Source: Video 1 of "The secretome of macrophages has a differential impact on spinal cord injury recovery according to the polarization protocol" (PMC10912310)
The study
The authors polarise mouse spleen-derived macrophages with different cytokines, collect what they secrete (soluble factors and extracellular vesicles, the secretome), and test it on cultured neurons and in mice with spinal cord compression.

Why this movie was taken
It belongs to the test on central nervous system neurons. Cortical neurons from E17 rat embryos are plated in the somal compartment of a microfluidic chamber, which separates cell bodies from distal axons. On day 5 in culture the axons are starved for 20 h, then the axonal compartment alone receives either secretome from macrophages stimulated with IL-10 and TGF-β1, or control Neurobasal medium. The frames have no label, so which treatment is shown is unsure. Transmitted-light view (phase contrast, 20x objective) of the axonal compartment; no fluorescent marker. Live imaging is described as lasting 14 h at 37°C and 5% CO2; frame interval and scale are not given, and no clock is printed.

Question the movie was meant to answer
How do distal axons behave in the axonal compartment during local treatment, and does their length change?

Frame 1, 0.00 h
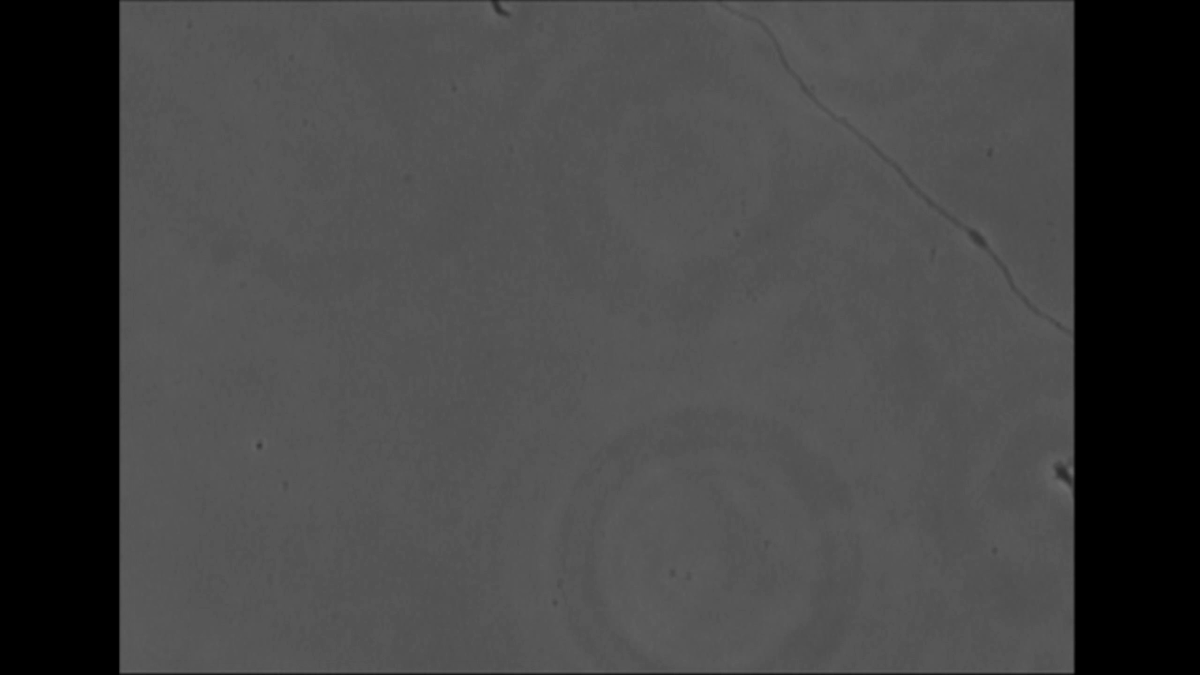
Distal axons of embryonic rat cortical neurons are growing here cut off from their cell bodies, which lie across the microgrooves in the somal compartment. Such an axon normally carries a microtubule core along which motors deliver membrane, mitochondria and other cargo from the soma, and it ends in an actin-rich growth cone that explores the substrate. Where adhesion holds and microtubules follow, the tip advances; where they fail, it stalls or retracts. The experiment bathes only these distal segments in macrophage secretome or plain medium after starvation, so it asks whether local signals, acting through receptors or vesicle uptake on the axon itself, can change its extension. Which treatment this is remains unknown.

At the start the territory is nearly empty, as expected if pioneers have only just arrived; in similar chambers cortical axons reach this side around day 4–5 (PMC10777054). One thin, unbranched axon crosses the field with both ends out of view, so its length cannot be judged; it is continuous rather than beaded into fragments, which argues against overt degeneration after starvation. Its single spindle-shaped swelling is probably a varicosity holding clustered organelles or cargo. Two dense tips just enter the field: a small bent one that looks like the end of another axon, and, below the long axon, an irregular, lobed structure. The second may also be a growth cone, though one frame cannot exclude a cell fragment. Movement will be the test.

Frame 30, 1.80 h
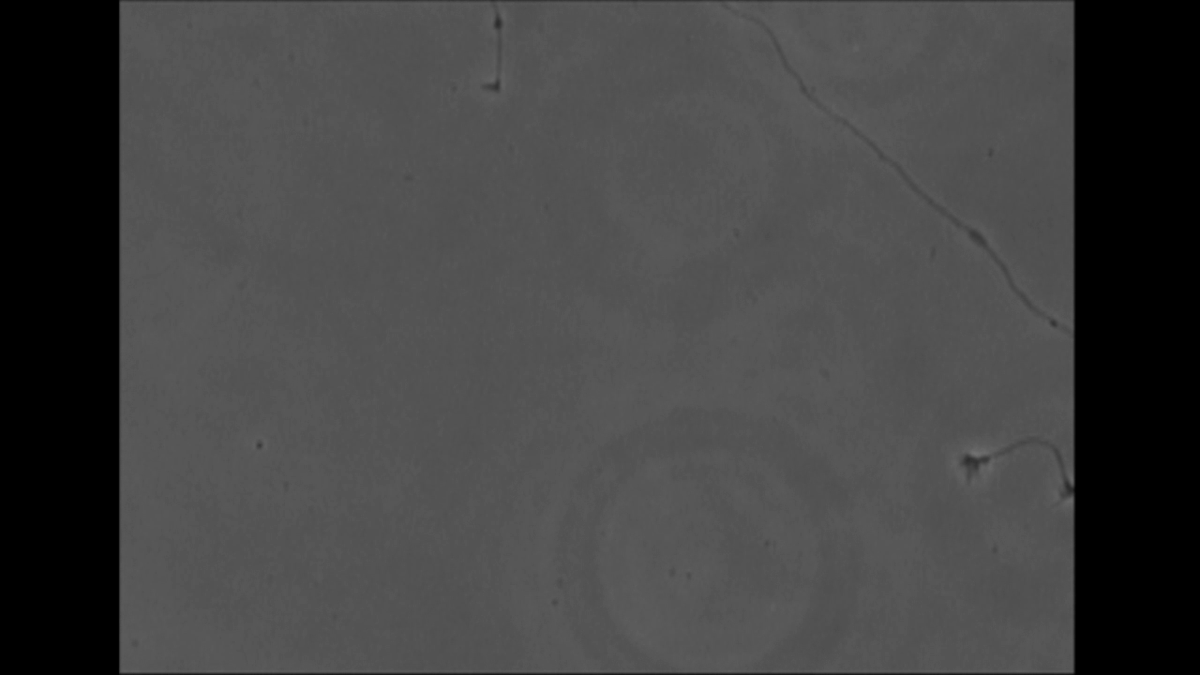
Two axons are now extending by growth cone advance, which settles the earlier doubt: the lobed structure is a growth cone, with a continuous shaft behind it. It surges from the first new image, at about 0.4 h, turns by 0.7 h, and is slow from about 1.5 h while spreading short protrusions. Each image is held for about 0.37 h, so no shorter pause can be read. Actin probably drives this probing, while new adhesions and invading microtubules turn the ground gained into shaft. Once turned, the shaft keeps its curve, so it is probably anchored to the substrate; tension would otherwise straighten it.

The third axon's tip has advanced on a straight shaft and nearly stalled by about 1.5 h, when it is small and bent sideways.

The long axon stays in place with its main varicosity fixed, but small swellings appear and shift along it on either side, probably transported organelles. With both ends out of view, which side is nearer the soma is unknown. From about 1.5 h a dense structure lies on the turning axon's shaft where it leaves the field; it could be a branch, a following growth cone or the edge of a cell. Without the treatment label, this growth cannot be credited to secretome.

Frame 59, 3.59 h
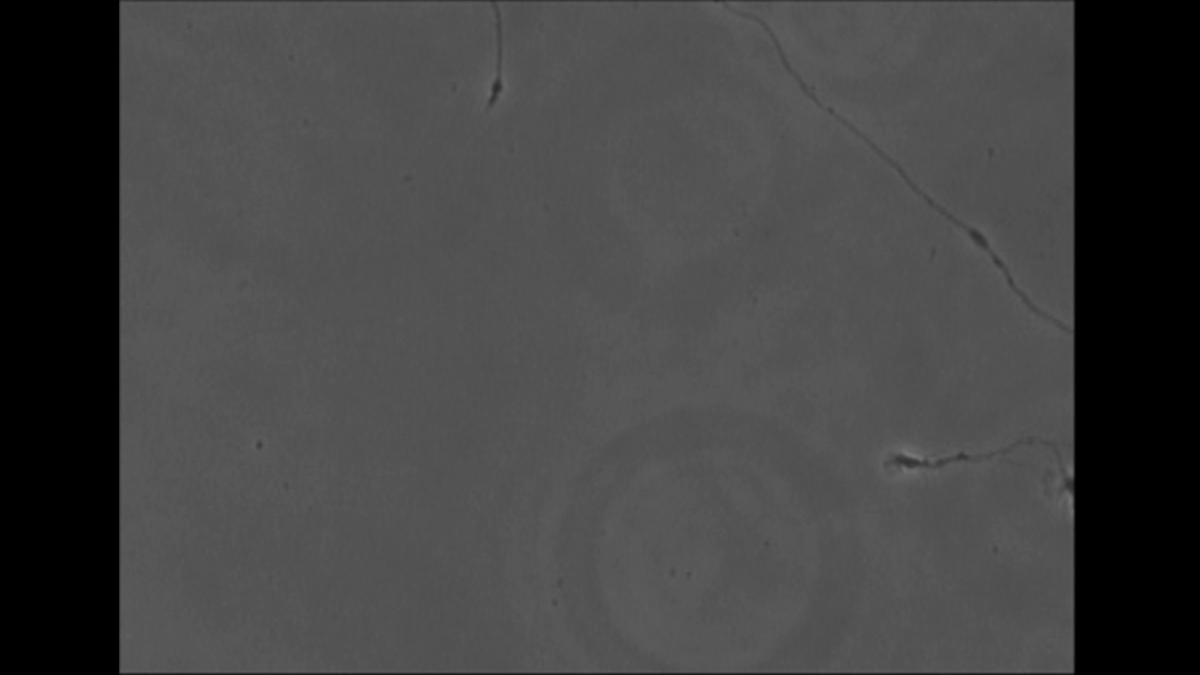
The turning axon is now converting ground won by its growth cone into lasting shaft. The broad, splayed cone narrows and moves ahead by similar amounts from image to image, without a detectable halt. As it leaves, by 2.6 h, a small bead stays on the shaft where the cone had been, so length is being added beyond that point. Probably microtubules have bundled there and trapped organelles or membrane. The older shaft thins but keeps its arc, suggesting firm anchorage while material is drawn forward.

On that shaft, where it leaves the field, the dense structure spreads a veil-like edge without advancing. This favours a living protrusion over debris: a branch, a second growth cone or the edge of a cell.

The third axon gains little. Its sideways tip rounds up, then sends a tapered process forward, a renewed probe its shaft has barely followed.

The long axon persists, with swellings still changing around its fixed varicosity.

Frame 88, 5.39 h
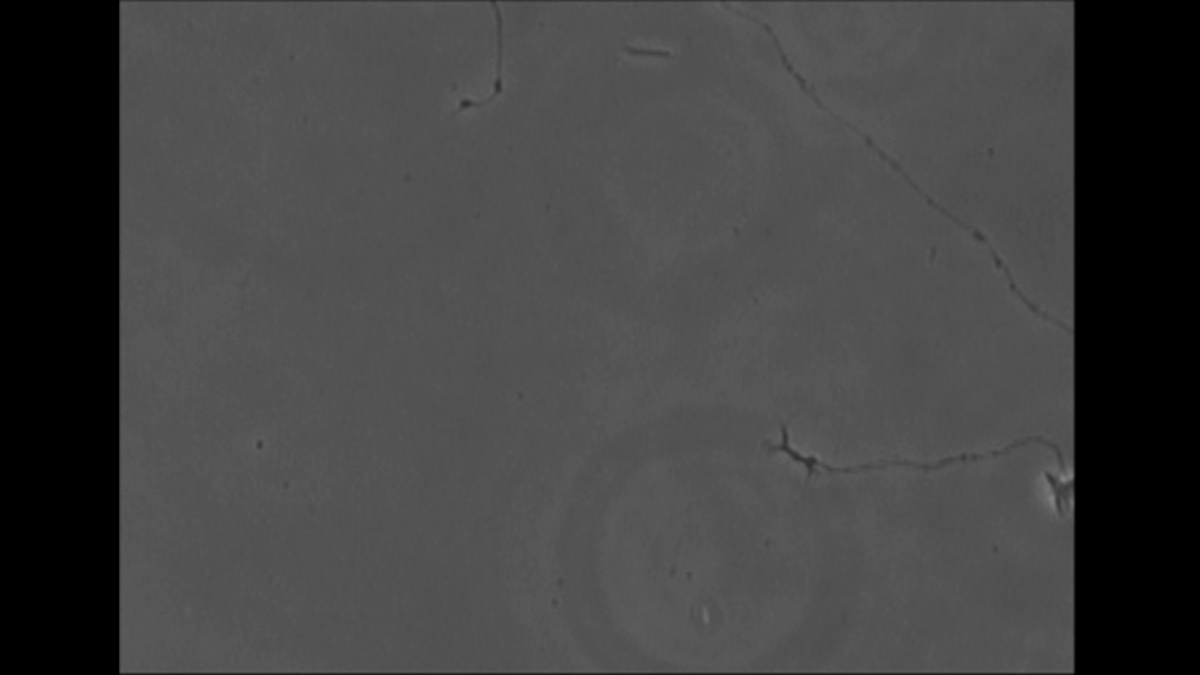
Growth cone exploration is now setting where new axon is laid down. The turning axon's cone advances steadily until about 4.5 h, when it is broad and splayed. By 4.8 h it has gained little more ground but has thrown out a long, thin process that hooks back with its own small tip. By 5.2 h that process is gone and the cone has moved ahead with a forked front, leaving short spikes where its rear had been. Probably microtubules never stabilised the side probe and actomyosin pulled it in, though it could instead have been reabsorbed into the advancing cone or folded back against the axon. The shaft bead stays fixed as the shaft lengthens beyond it, so growth is still being added distally.

The third axon withdraws its forward process, then probes sideways. A bead remains at the stalled tip, with a thin new segment beyond it bent almost at a right angle.

The dense structure throws out spiky arms but hardly advances, still a living protrusion of uncertain kind. The long axon's main varicosity rounds by 3.7 h, then shrinks by 5.2 h while smaller swellings stand out, probably as its cargo redistributes; the shaft remains continuous.

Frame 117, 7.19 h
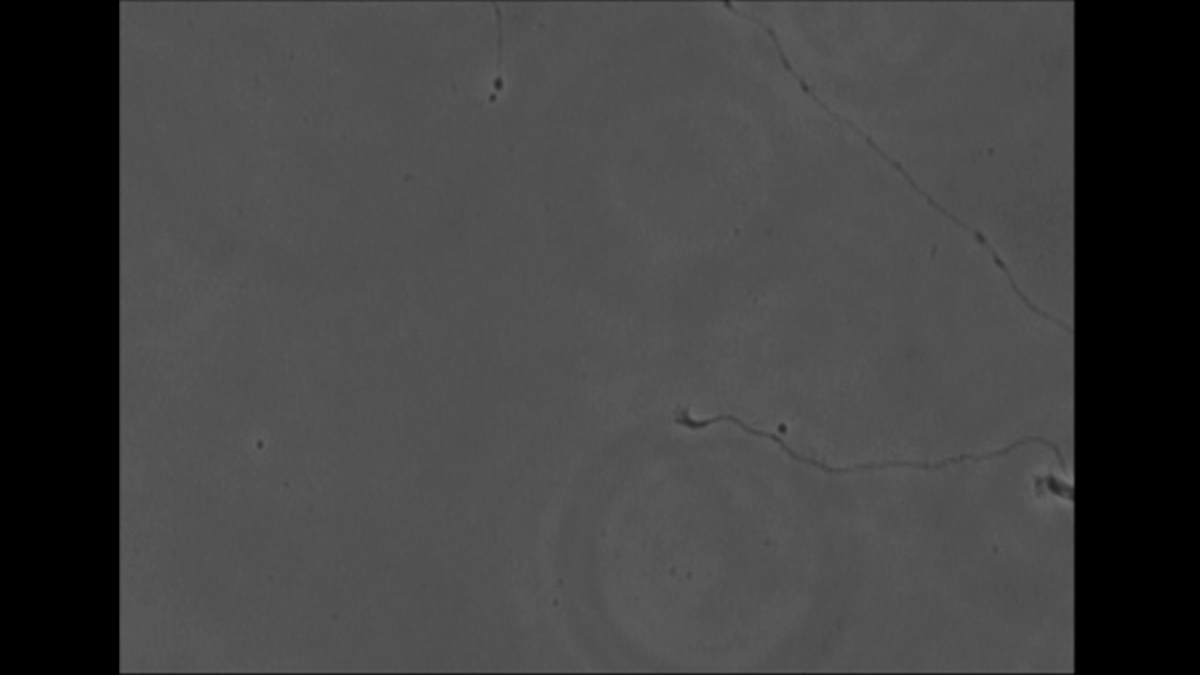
The turning axon now chooses between competing protrusions. Its cone swings sideways, then splits by 6.0 h; the forward arm becomes the new tip, while by 6.3 h the side arm has shrunk to a round body beside the shaft. Microtubules probably entered and stabilised only the forward arm. The body may be its remnant, still tethered by a thread too thin to resolve, since it touches the shaft at 6.7 h and then lies apart. The tip advances throughout, with its smallest forward gain around 6.7 h.

Where the cone's rear had been, the shaft sprouts a side branch that lengthens until 6.3 h, then is gone by 6.7 h, probably for lack of stable microtubules. At 5.6 h a faint thread also loops beside the shaft and rejoins it, perhaps what is left of the hooked process. The shaft bead I used as a landmark has faded, so it was probably transient cargo.

The third axon reaches out once more, then loses ground: its bent segment breaks up into beads by 6.0 h, and the last one draws back toward the stalled tip. This suggests retraction, though local degeneration is possible. The dense structure reshapes its arms and edges forward slightly. The long axon persists.

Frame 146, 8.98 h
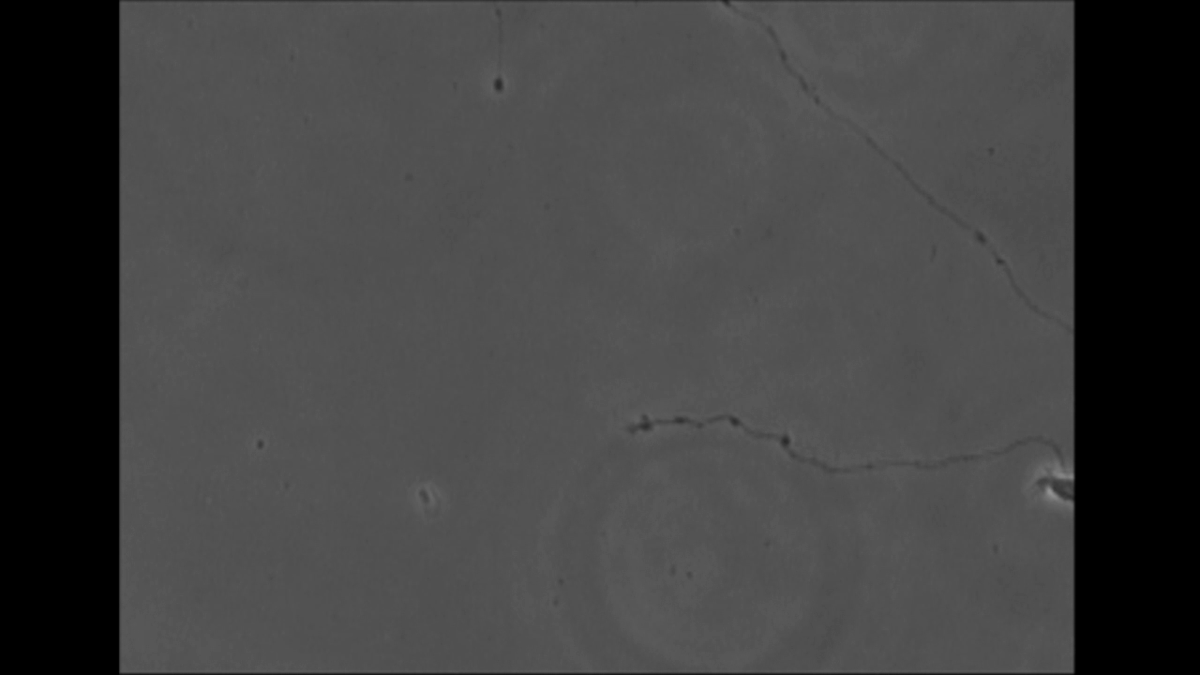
The turning axon is now recovering its failed side arm while extending its main tip. The round body rejoins the shaft by 7.4 h and stays there as a fixed bead, which supports the idea that it was a tethered remnant pulled back in, probably by actomyosin. The forked cone narrows and advances until about 7.8 h, nearly halts until about 8.5 h, then forks again and moves on, ending compact. Behind it, a swelling sits nearer the soma by 7.8 h, nearer the tip from 8.2 h, and briefly bears a short side spike before edging back. This could be organelles or membrane moving both ways. An actin wave is also possible, though in young hippocampal neurons these growth cone-like waves travel mainly toward the tip (PMC5741660). The distal shaft is more beaded, yet it stays continuous behind an advancing tip, so degeneration is unlikely.

The third axon absorbs its last small bead into one rounded tip by 7.8 h, favouring retraction. It stays stalled, and its shaft has faded while the long axon has not to the same degree, so the thinning is probably real.

The dense structure keeps reshaping its spikes without advancing. Its stronger phase halo suggests it is thick, which makes the edge of a cell a more serious candidate beside a growth cone or branch.

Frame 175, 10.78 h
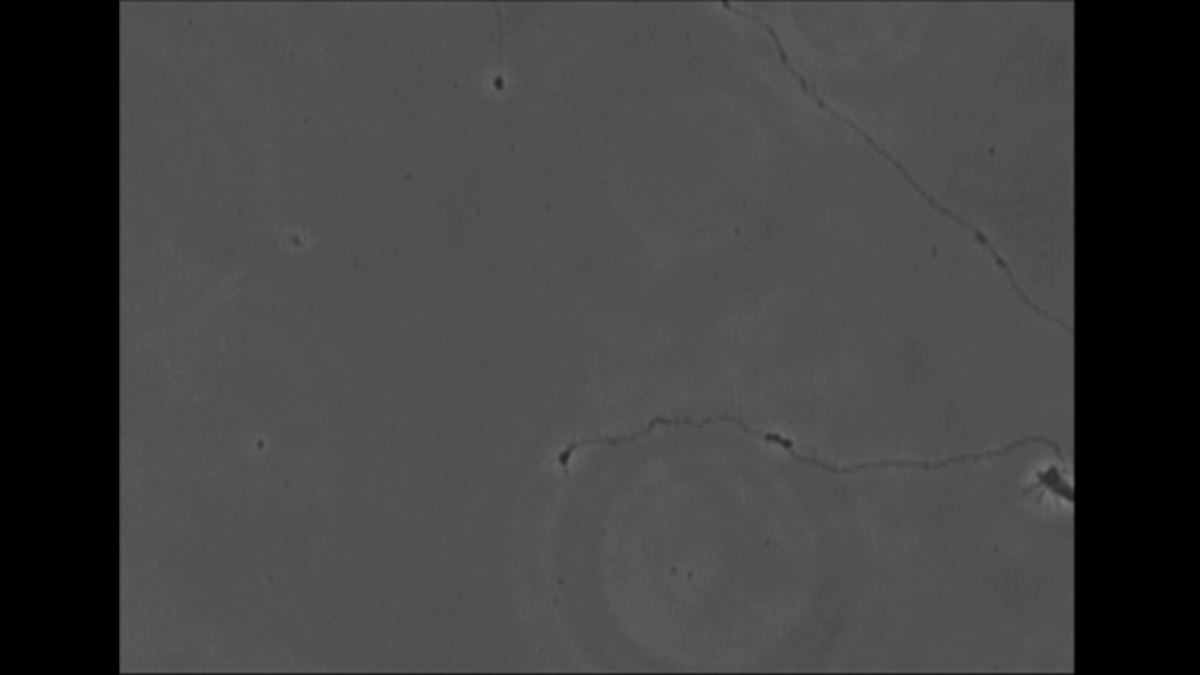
The turning axon is laying down new length while excess material gathers further back on its shaft. Its cone gains ground in modest steps until 10.0 h, nearly halts until 10.4 h, then turns and jumps ahead by 10.8 h, ending compact. A kink persists near its earlier position, so growth is still distal and that point is probably anchored.

Meanwhile, the mobile swelling moves toward the soma in steps and meets the fixed bead by 10.4 h. Retrograde transport by dynein is possible, but phase contrast cannot show what moves, or whether their contents fuse or merely lie together. Distal shaft beading largely clears as the tip advances, further evidence against degeneration.

The dense structure is compact at about 9.3 h, then sends out and remodels fine, filopodia-like spikes from a broad end on a thick trunk. This confirms active protrusion, but either a growth cone or a cell's leading process fits. The third axon remains stalled, and the long axon is essentially unchanged.

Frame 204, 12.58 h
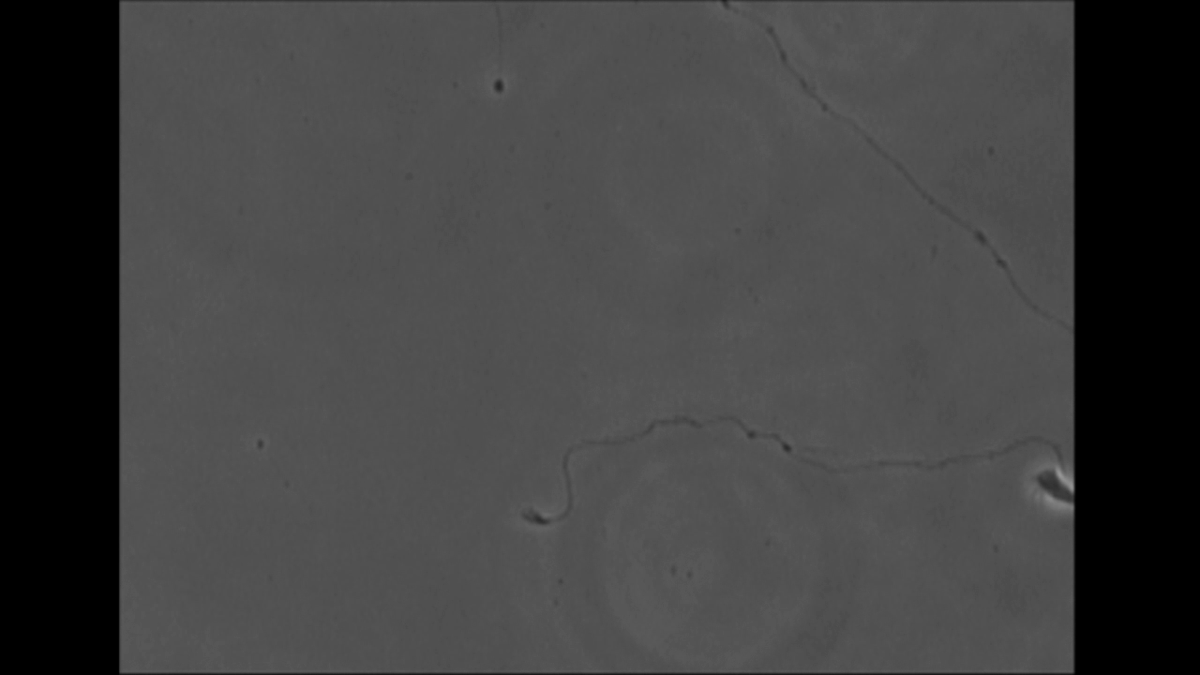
The turning axon is now extending by steering its growth cone through a second sharp turn. After the bend it had just made, the tip advances in every new image on its new course. Between 11.9 and 12.3 h it swings almost at a right angle, with an elongated, splayed cone. The first bend stays where the tip had turned, so new shaft is probably anchored as it forms. No visible obstacle explains the turns; unequal adhesion or microtubule entry across the cone is a guess.

The gathered material is redistributing. The paired swellings separate by 11.2 h, form one compact body by 11.5 h, shift toward the tip by 11.9 h, and end as two smaller beads. This weakens a purely retrograde reading and favours movement both ways. The bead I called fixed nearly vanishes at 11.9 h and returns by 12.3 h, so that site may trap passing cargo rather than hold a permanent remnant. From 11.9 h a faint second strand leaves the shaft just soma-ward of that site and runs beside it. It may be a thin collateral or a second, closely bundled neurite coming apart from the first.

The dense structure loses most spikes, briefly probes again, then becomes smooth and blunt without advancing much. The other axons are essentially unchanged.

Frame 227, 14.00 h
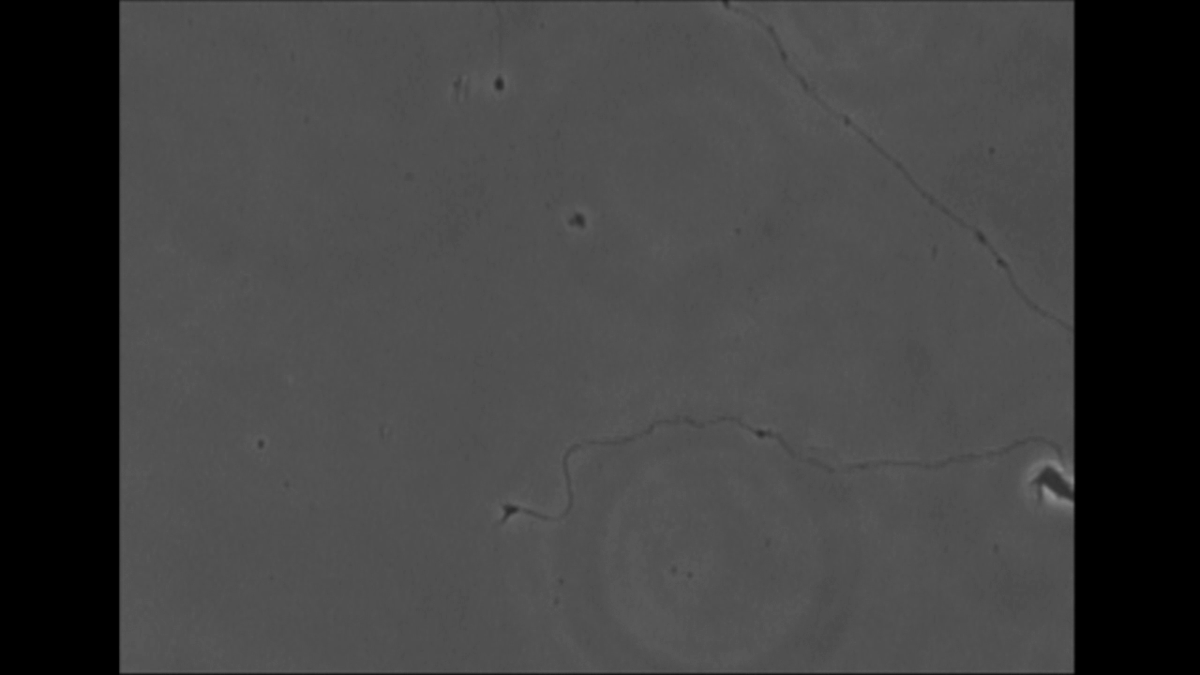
The turning axon's growth cone is mostly reorienting now, so it adds little length. It edges forward at 12.6 h, then gains nothing in the next two images while its tip bends sideways by 13.4 h. By 13.75 h it has moved ahead again with a forked front. The two sharp bends persist behind it, supporting a well-anchored shaft. Probably actin keeps testing directions until microtubules commit to one.

Its two beads now behave differently. By 13.0 h the one nearer the soma has left its site, and a similar bead lies further soma-ward, on the faint strand beside the main shaft rather than on the shaft itself. If it is the same bead, it moved along that strand, as cargo or as the swollen tip of a thin collateral. By 13.4 h it is gone, while the strand persists faintly and a smaller bead stands out further soma-ward on the shaft. The other bead stays, then elongates and shifts slightly soma-ward.

The dense structure regrows spikes and ends with angular arms, so its blunt phase was only a lull. The third axon remains stalled. A body newly lying apart from the axons has no visible shaft and is probably drifting debris.

Over 14 h, then, neighbouring axons diverged: one lengthened, one stalled, and the long one persisted with unmeasurable length. Without a treatment label or paired control, this cannot show a secretome effect.

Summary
Distal axons lengthen when an actin-rich growth cone explores and grips the substrate, then microtubules and soma-derived cargo turn the ground won into shaft. That machinery is known from other work; phase contrast shows only its outcome. One axon, at the field's edge at 0 h, kept extending, with a few short halts. It surged and turned by 1.5 h, forked and kept one arm by about 6.3 h, lost a side branch by 6.7 h, and made two sharp turns between 10.4 and 12.3 h. Its older bends mostly held their place, so growth was at the tip and the shaft was probably anchored. From about 7.8 h, swellings shifted both ways along it, possibly transported organelles. Another axon grew early, stalled by about 1.5 h, put out a bent new segment until 5.6 h, then lost it by 7.8 h and ended as a rounded tip. The long crossing axon stayed continuous while its swellings rearranged. A dense structure protruded repeatedly but advanced little. The movie updates only about every 0.37 h, so faster events and shorter pauses are not recorded.

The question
The movie partly answers the question. Length does change, but differently in each axon. The turning axon lengthens throughout: following its bends, its visible length is about 2, 30, 62, 81 and 100% of the final value at 0, 3.59, 7.19, 10.78 and 14.00 h, so it adds about three-fifths as much shaft after 7.19 h as before. The stalled axon is longer at 3.59 h than at 0 h, is longest around 5.6 h with its bent segment, and by 7.8 h is back to about its 1.5 h length, where it holds. The crossing axon cannot be measured, because both ends lie out of view. None visibly fragments along its whole shaft. With no treatment label, scale, paired control or adequate number of axons, nothing here can be attributed to secretome.

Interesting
The stalled axon ends in a rounded bulb while its neighbour grows, and its shaft fades to roughly a third of its 3 h contrast although the crossing axon ends unchanged. This could mean cytoskeletal collapse or failing supply from the soma rather than a poor shared medium. The stall and fading are certain, their cause is not. Live tubulin and actin labels, with mitochondrial imaging, would test it.

Swellings pause, pair and separate near the site where the turning axon's side arm was lost (7.4–14 h), and from 11.9 h a faint strand runs beside the shaft there, carrying a bead at 13.0 h. The old branch point may trap cargo, or a thin collateral or bundled second neurite may carry some of the beads. I am only moderately sure of bidirectional movement, because beads cannot be followed between images. Sparse membrane labelling with labelled mitochondria and lysosomes, filmed every few seconds, would test it, as would dynein inhibition; labelled actin would test for actin waves.

The dense structure forms spikes for hours on a thick trunk, which looks thicker after 11 h, while advancing only a few percent as far as the turning axon. It may be a non-neuronal cell entering the axonal compartment, which would add another possible responder to treatment. Confidence is low, since a large growth cone also fits. Staining for GFAP, nestin and βIII-tubulin, with a nuclear dye, would decide.

